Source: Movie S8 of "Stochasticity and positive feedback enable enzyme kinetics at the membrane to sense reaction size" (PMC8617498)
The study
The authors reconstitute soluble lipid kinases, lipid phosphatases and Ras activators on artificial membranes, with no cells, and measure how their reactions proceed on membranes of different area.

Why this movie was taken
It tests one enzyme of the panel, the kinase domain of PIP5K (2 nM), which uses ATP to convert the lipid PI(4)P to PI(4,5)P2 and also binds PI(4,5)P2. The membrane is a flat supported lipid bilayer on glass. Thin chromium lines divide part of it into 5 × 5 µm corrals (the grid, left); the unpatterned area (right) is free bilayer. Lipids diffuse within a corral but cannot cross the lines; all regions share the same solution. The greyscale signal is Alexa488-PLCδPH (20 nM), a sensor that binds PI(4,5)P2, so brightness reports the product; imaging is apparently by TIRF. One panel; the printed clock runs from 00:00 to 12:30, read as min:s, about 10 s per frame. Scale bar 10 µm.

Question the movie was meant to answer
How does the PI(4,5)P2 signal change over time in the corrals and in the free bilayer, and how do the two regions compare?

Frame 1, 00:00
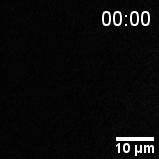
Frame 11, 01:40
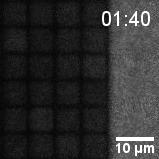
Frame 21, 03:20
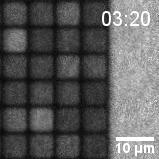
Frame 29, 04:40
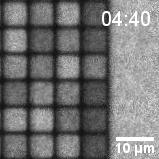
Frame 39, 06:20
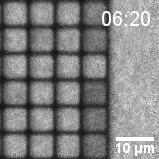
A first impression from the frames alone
Every corral runs slower than the open membrane: a one-sided shift, present from the first detectable signal. Seen: the open bilayer is ahead by about 00:20. At 01:40 every corral holds less than a third of its signal, and even the leaders trail by over a minute at half-rise. No visible corral is ahead of it. Established: kinase reaches all membranes from the same solution, so with linear kinetics the corrals should average to the open-membrane pace, with some ahead and some behind. Chance landing alone gives scatter, not a shift shared by all. Inference: either a non-linear step (product feedback or kinase dimerization) already acts at barely detectable product and needs a shared pool larger than 25 µm², or the grid region receives or keeps less kinase. How early the gap appears is the hardest part for late feedback to explain.

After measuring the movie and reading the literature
Small membrane patches start slower than open membrane
In one movie, a lipid kinase makes its product about five times more slowly on all 24 visible 5-micrometre membrane squares than on the open membrane beside them, from the first minute; the source paper already plots this lag, and why it appears so early is untested.

What decides the cause could not be tested: the movie shows product, not kinase, so landing and dwell on the grid are unknown.

The kinase PIP5K turns one membrane lipid into another and is drawn to its own product. In this field the open bilayer leads all 24 walled-off squares. Both regions end equally bright, so the gap is in pace. Half-completion is 101 s on open membrane and 175-321 s in corrals; 0 of 24 are ahead. The gap is there early: after the sensor arrives, corrals rise at 0.21 of the open rate in the first minute (95% CI 0.19-0.24), far outside the scatter of equal-sized open patches. At equal product they still run at 0.40-0.45 of the open pace below 20% product. Later 3 of 24 reach the open rate, although the averaged corral trace does not fully recover. One claim was overstated: at 01:40 the leading corral holds 40%, not under a third.

Among five other movies, three lag and two do not. An immediate gap is rarer: PTEN and DrrA-OCRL show one, while SOS-HDPC starts level and then falls behind. SOScat, which also has feedback, shows no lag. That argues against a generic grid artefact, and equally against feedback being enough by itself.

The finding is in the source paper. Fig. 3E plots it and Fig. S2H shows 100 corral traces, all behind the open bilayer and split in the first tens of seconds. The paper explains it by positive feedback weakened at small copy number, backed by mutants and fusions.

What remains is narrow. The published simulations start together and separate later, and none of my eight unfitted, well-mixed simulations gave a large early deficit. In the movie the deficit comes first, with corrals alike (CV about 0.17), and the scatter grows later. The nearest other paper opened, on PIP5K dimerization, ties scatter to high product and reports homogeneous initial rates. Reduced kinase supply or retention on the grid is not excluded; the 2 nM SOScat control speaks against it only for another protein.

Post hoc, the six corrals next to the open bilayer start fastest and finish slowest; so the 24 corrals are not fully independent.

Verdict: real and already published as a main result; only the early timing lacks a stated explanation, and its cause is open.

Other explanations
1) Lower kinase delivery or retention over the grid (chromium adsorption, edge loss), about 25% as a major contributor; not tested. For: early, uniform deficit; 2 nM enzyme; most size-insensitive enzymes were used at 50 nM to 23 uM, so loss of a scarce enzyme is poorly controlled. Against: SOScat at 2 nM shows no lag (different protein); the paper states the ~9 nm lines barely affect solution flow; 3 of 24 corrals reach the open rate late. No centre-to-edge gradient in corrals, but lipid mixing makes this uninformative.
2) Dimerization (about 20%, overlaps with the main explanation). For: PIP5K dimerizes and the D51R mutant loses corral scatter. Against for the early gap: that paper reports homogeneous initial rates and places scatter at high product; 0.45 s dwell and ~0.2 um2/s imply <1 um explored (inference); my dimer runs gave no deficit.
3) Black level, gamma, blur: rejected as the cause (<3%), though gamma changes the size.
4) Chance landing alone: rejected, 0 of 24 ahead.
5) Finished open bilayer competing for kinase: the column beside it is fastest at 100 s (0.157 vs 0.127-0.146) and slowest at 220 s (0.371 vs 0.55-0.59; t50 delay 66 s, permutation p<1e-4). Post hoc, 6 corrals, one field, one exception; absent in S2, S7, S9, S10. It cannot explain the first-minute gap and shows that corrals are not fully independent replicates.

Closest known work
PMC8617498 (source, opened) is the nearest: same reaction, same one-sided lag, plotted per corral. Left as new: only the numbers for the first-minute and equal-product deficit, and their mismatch with the simulations. PMC9470164 (eLife 2022, passages opened): PIP5K in 5x5 um corrals, dimerization drives scatter, initial rates homogeneous; the passages read compare corrals with each other and with D51R, not with open bilayer. PMC11405805 and PMC4687633: search openings only. Hansen 2019 PNAS, cited by the source: a recalled id was not in the open collection, not read. One search on chromium grids and enzyme depletion found nothing relevant.

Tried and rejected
Frame-1 black level (from frame 2 the ratio stays 0.16-0.22); gamma; plateau difference; open-patch noise null; open-bilayer gradient (flat to a few per cent, but slightly lower next to the grid at 40-60 s: 0.135 vs 0.156 at 40 s); centre-to-edge gradient; 8 well-mixed simulations (illustrative); column effect (post hoc, reverses with time). Weaknesses elsewhere: S2 and S4 plateaus differ between regions (188 vs 140; 135 vs 87), so their normalised ratios are less safe; S4 too noisy for equal-product analysis. S1, S3, S5, S6, S11 not opened.

